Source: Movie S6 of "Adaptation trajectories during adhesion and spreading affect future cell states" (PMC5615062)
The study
The authors seed human mesenchymal stem cells (hMSCs) at low density on substrates with different mechanical properties (polyacrylamide gels coated with collagen or fibrin, and collagen or fibrin hydrogels) and follow the cells over the first 24 h.

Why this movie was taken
It is one of three bead displacement movies (coated polyacrylamide, collagen, fibrin) made to compare the substrates under spreading cells. This one is an hMSC on a collagen type I hydrogel (<1 kPa); the gel is identified from the supplement list, not from a label in the frames. Fluorescent beads were mixed into the gel as position markers. Left: bead fluorescence, with coloured bead tracks overlaid in later frames (the colour code is not explained; probably time). Right: transmitted-light view, apparently of the same field. One image every 10 min; printed clock (read as h:min) from 00:00 to 09:50. The paper takes initial bead positions about 20 min after seeding, so 00:00 is probably near then. No scale bar.

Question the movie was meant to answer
Do the beads in the gel move while the cell is on it, and if so when, where and how far, and how does this relate to the cell's shape?

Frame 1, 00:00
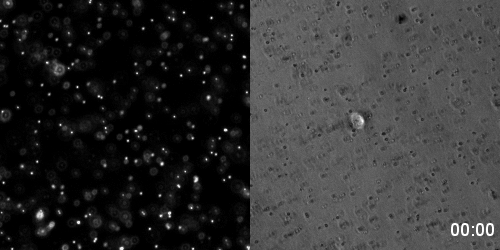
A single human mesenchymal stem cell has settled on a soft collagen I gel and has not yet spread: in transmitted light it is compact, rounded and refractile, with no protrusions resolved at this magnification. Such a cell normally grips collagen through integrins, mainly the collagen-binding β1 family, which link the fibrils to actin. Actin polymerization pushes out protrusions, while myosin II pulls the adhesions back toward the cell centre.

What the gel does with that pull is the point of the experiment. Collagen I is a network of fibrils held together largely by non-covalent contacts, so in other work cells align, stiffen and draw in fibrils, sometimes many cell lengths away and partly irreversibly. A linked elastic polyacrylamide gel usually confines strain closer to the cell.

The beads, probably trapped in the mesh, report its local displacement. They surround the cell on all sides and lie at several depths, sharp in focus and ringed out of focus, so the sharp ones will report in-plane motion best. This frame supplies only their starting positions. The cell may already have early adhesions about 20 min after seeding, but neither adhesions nor force can be seen here. Inward bead motion would indicate traction; a shared drift of the whole field would not.

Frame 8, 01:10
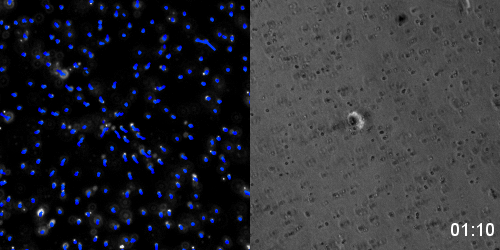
The stem cell is already pulling the collagen toward itself while still round. Beads around it move inward, and their tracks converge on the cell from several sides rather than sharing one direction, which argues against simple field drift. Displacement is barely measurable at 00:10–00:20, clear close to the cell by 00:40, and keeps growing to 01:10. By then the inward motion still shows at least five cell diameters away, and between two and five diameters it falls by less than half. One flank is pulled about twice as far as the others, possibly because adhesions formed unevenly or the fibrils there are better connected.

The cell itself gains only a darker centre inside its bright rim, perhaps slight flattening or a focus change, without resolved protrusions. So visible spreading is not required for traction here. Probably myosin II tension reaches fibrils through early integrin adhesions or fine, unresolved extensions, and the fibril network carries the strain outward. Rounded cells in other collagen gels also deform the matrix (PMC5635002). The isolated long, kinked track far from the cell appears abruptly and is probably a linking error.

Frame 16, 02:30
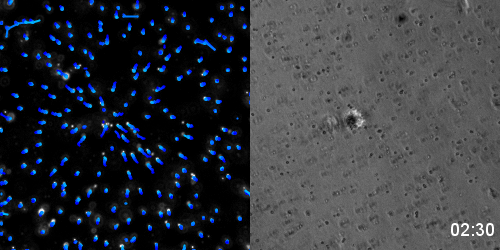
The stem cell keeps hauling collagen inward while staying compact. Tracks on the flanks that lagged at 01:10 lengthen toward the cell, filling out a radial pattern. The strongly pulled flank still gains at least as much as most others and stays ahead, so the pull has become more even in proportion but not in size. The largest inward movements, close to the cell, now reach nearly half a cell diameter. Most of the gain comes by about 02:00, then growth slows, and no clear recoil appears. Sharp beads also crowd close to the cell, suggesting that matrix is being gathered there.

Probably actomyosin tension is meeting more resistance from fibrils that align and stiffen as they are stretched. Adhesions sliding or detaching could also slow the displacement. Without releasing the force, held elastic strain cannot be told from lasting fibril rearrangement.

The cell's rim looks more ragged by 02:30, possibly from small blebs or early protrusions, but its diameter has grown only by a tenth or slightly more, so traction still precedes obvious spreading. The mottled shape beside it at 02:30 appears suddenly, like similar passing shapes earlier, and is probably floating material rather than a protrusion.

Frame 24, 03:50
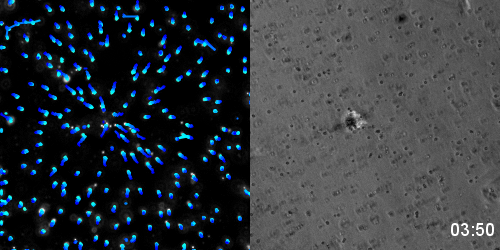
The stem cell goes on gathering collagen, but more slowly. From 02:30 to 03:50 beads on most sides still creep inward, adding about a quarter to their displacement at roughly three-fifths of the previous rate, and they do not spring back. Probably steady myosin II tension works against fibrils that stiffen as they stretch, while fibrils that slip or re-bond let the gel keep creeping. In other collagen gels, disabling actin only partly reverses such displacement (PMC3382645, PMC5635002).

The flank facing the left edge of the field is the exception: beads there gain almost nothing, and some lower ones slip back slightly. A small bright patch appears at that same edge from about 03:40, possibly part of a neighbouring cell, which could already resist our cell's pull.

The cell body remains compact and ragged, so the large displacement still comes without a matching increase in spread area. The mottled shape beside it is gone by 02:40, as expected of floating material. The dark streak touching the cell on that flank has been there since 00:00 and overlies a haze of out-of-focus beads, so it need not be a protrusion; it darkens as the gel is drawn in, probably because this material is packed against the cell. The forked track that appears on the opposite side by 03:00 is probably a linking error.

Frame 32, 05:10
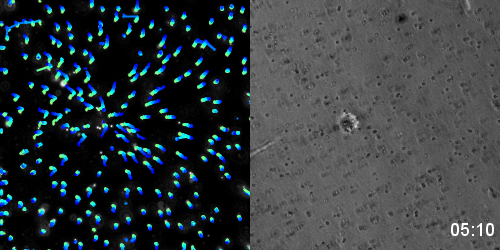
A second source of pull probably now acts on the gel, dragging the stem cell and its gathered collagen sideways. The bright patch at the left edge grows into a ragged, forked front, then by 04:50 into a thin process whose tip reaches about one and a half cell diameters into the field by 05:10. From about 04:20 the settled radial tracks bend. Part of that bend is a small sideways shift shared by the whole field, which may be drift. What remains is local: beads between our cell and the process, and above that line, converge on the process tip, and our cell moves the same way, while lower beads on that side move slightly away from the edge. Such convergence fits pulling on shared fibrils, probably by a neighbouring cell, and cannot come from uniform drift.

The dark streak beside our cell roughly lines up with the process, but because it was there from the start, over out-of-focus beads, the match does not show that collagen has aligned. Aligned bundles between rounded cells are known from other collagen gels (PMC5635002), so they remain plausible. Our cell stays compact and becomes rounder, so the new bead motion does not come with spreading and need not mean that its own contraction has risen.

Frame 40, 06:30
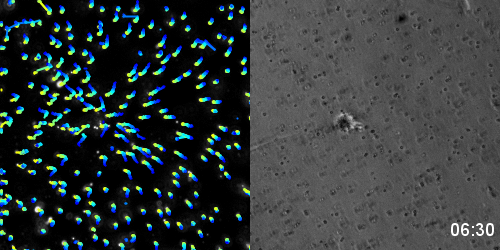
The pull toward the neighbour's side continues, even though its bright process is withdrawing. Newest track segments lengthen most between our stem cell and that edge, including lower beads that now turn outward; beads on the far side add only small steps the same way. This gradient again argues against pure drift. From about 05:40 the process shortens and dims, leaving by 06:20–06:30 a faint line leading toward our cell's dark streak. The process may be contracting while still attached, dragging fibrils with it; the line could be tensed collagen or a thin cell remnant, and a focus change may add to the dimming.

Our cell shifts slightly with the gel and loses its round outline: its far side becomes irregular from about 06:00 and bears a bright, lobed extension by 06:30. This could be blebbing or a first protrusion. Nearby beads show no matching burst of inward motion, so the shape change does not yet signal stronger traction. The abrupt oblique track segments beside the cell and at the upper edge are probably linking errors.

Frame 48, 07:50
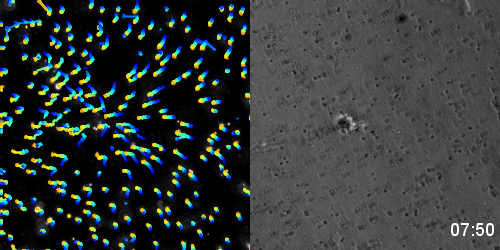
The pull from the neighbour's side continues to about 07:10, then slackens toward a new plateau. Beads between our stem cell and that edge, especially those just below the line joining them, step outward mostly between 06:40 and 07:10; later positions pile up at the track ends. Beads on the far side move little, and there is no clear local recoil, only a small shift shared by the whole field by 07:50. The gel therefore holds its displacement, either because tension persists or because fibrils have rearranged.

The neighbour's process is very faint around 07:10–07:20, but its line still leads toward our cell, and by 07:50 a second, lower strand has lengthened from the edge by about one and a half cell diameters. This favours a neighbour that retracts and re-extends, probably along tensed fibrils, over one that has detached for good. The compact bright body seen from 07:30 to 07:50 is not an advancing tip: it starts near our cell's streak and slides along the line toward the neighbour, about one cell diameter every 10 min. It may be a retracting remnant or floating debris.

Our cell's lobed extension shrinks until it is nearly gone at 07:30 and is prominent again at 07:50, which fits blebbing or unstable protrusion better than committed spreading. The cell stays compact, and nearby beads show no convergent inward burst, so its changing outline still does not track gel displacement.

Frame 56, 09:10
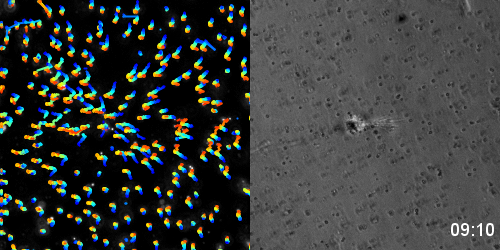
The stem cell now commits to a polarized protrusion on the side facing away from the first neighbour. From about 08:00 the lobe I had read as unstable lengthens until about 08:50, then holds as a streaked fan nearly two cell diameters long. Its fine rays are probably actin-driven extensions following collagen fibrils, perhaps mixed with fibrils they have aligned. The body shifts the same way.

The gel leaves its plateau at the same time. Beads beyond the fan move mostly between 08:00 and 08:40: those below its axis turn sharply up and partly toward the far edge, while those above turn down, so they gather toward the axis. A dark, mottled object is prominent at that edge from about 08:10 to 08:40, so another cell outside the field may be pulling. From about 08:40 the pattern becomes convergent: beads beyond the fan start back toward it, and trailing beads on the first neighbour's side reverse and follow the body. They do so although the neighbour's lower strand lengthens toward our cell until about 08:40, which suggests that our cell's own pull is rising. Fan traction could explain both motions, since fibrous gels narrow sideways when stretched along an axis. Timing links protrusion and bead motion here, but does not show which drives which.

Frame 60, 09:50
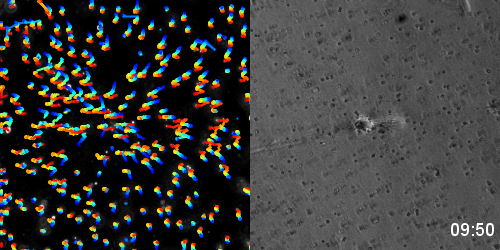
The stem cell now pulls along its polarized axis and hauls its body after the fan. The body advances about half a cell diameter between 09:10 and 09:50, in small steps throughout. The fan tip also creeps forward, so the fan keeps nearly its full length while its rays blur. Actomyosin contraction behind an anchored front would carry the body this way.

The collagen follows. Beads trailing the cell, many dragged earlier toward the first neighbour, step toward the fan faster than before, moving about a quarter of a cell diameter in these 40 min. Beads just beyond the fan step back toward it, and the motion weakens away from the axis. This convergence argues against drift and strengthens the case for fan traction. Slackening at the first neighbour could add recoil, but trailing beads now pass the positions they held before that neighbour pulled, which recoil alone would not explain, and the neighbour's thin line persists. A mottled object at the opposite edge, probably another cell, could also pull.

Across the movie, then, the round cell displaced the gel first, and protrusion became linked to gel motion only late.

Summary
A stem cell and a soft collagen network work as one mechanical system: probably myosin II tension, passed through integrins, draws in fibrils, which carry strain well beyond the cell. From about 00:40 the rounded cell clearly pulled beads inward from all sides, about twice as far on one flank. Most of this gain came by about 02:00; the gel then crept inward ever more slowly to about 04:10, without clear recoil. Tension against stiffening fibrils, with some lasting fibril rearrangement, could explain that.

From about 04:20 to 07:10 the cell and nearby gel were drawn toward one side, where a process had entered the field, probably from a neighbour pulling on shared fibrils; much of this motion came after 05:50, while the process was dimming. From about 08:00 the cell extended a fan away from that side, nearly two cell diameters long by 08:50. Beads beyond it gathered toward its axis between 08:00 and 08:40. From about 08:40 beads on both sides converged on the fan, and by 09:50 the body had advanced about half a diameter, as expected if an anchored front was pulling. Another cell beyond the opposite edge may have contributed.

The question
Yes, the beads move, early and far. Frames 00:00 and 02:30 show this best: the largest inward movements, near the cell, are nearly half a cell diameter, and radial motion reaches at least five diameters away. The cell is still compact then, so large gel displacement does not require visible spreading. Frames 05:10 and 07:50 show sideways motion without spreading, and 09:50 shows elongation with renewed bead motion. The link to shape therefore appears only late. In the companion movie on coated polyacrylamide the reverse holds: the cell has spread by 01:50, yet bead tracks hardly lengthen over the same time. On fibrin, clear bead motion starts later, at about 04:00–05:00.

The movie answers when, where and how far in cell diameters, but the shape relation only partly. It has one cell, no scale bar, no cell-free control, small shifts shared by the whole field and probable outside pulling, and bead displacement is not force.

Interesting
First, cells may be mechanically coupled through collagen. The neighbour's process and the line toward our cell coincide with directed gel motion (moderately confident). In a companion movie on collagen, faint lines join two still-rounded cells, and in other work collagen bundles form between rounded cells (PMC5635002). The dark streak beside our cell is weaker evidence, because it was there from the start over out-of-focus beads. Imaging fibrils by reflection or second-harmonic microscopy, then cutting the line with a laser, should show whether it carries tension.

Second, the gel may be permanently remodelled. Beads show no clear recoil as the early pull slows or from 07:10 to 08:00, but steady tension would look the same (low confidence here). In other collagen gels, disabling actin only partly reversed the displacement (PMC3382645). Relaxing this cell with an actin or myosin inhibitor, or lysing it, would separate elastic recoil from lasting displacement.

Third, gel strain may set the cell's polarity. The fan forms roughly along the line joining our cell to the neighbour, but points away from it. Fibrils aligned by earlier pulling could guide it, a second cell could attract it, or the match could be chance (low confidence). Pre-stretching cell-free gels, or pulling on one side with a needle, and scoring the fan's direction over many isolated cells would test this.

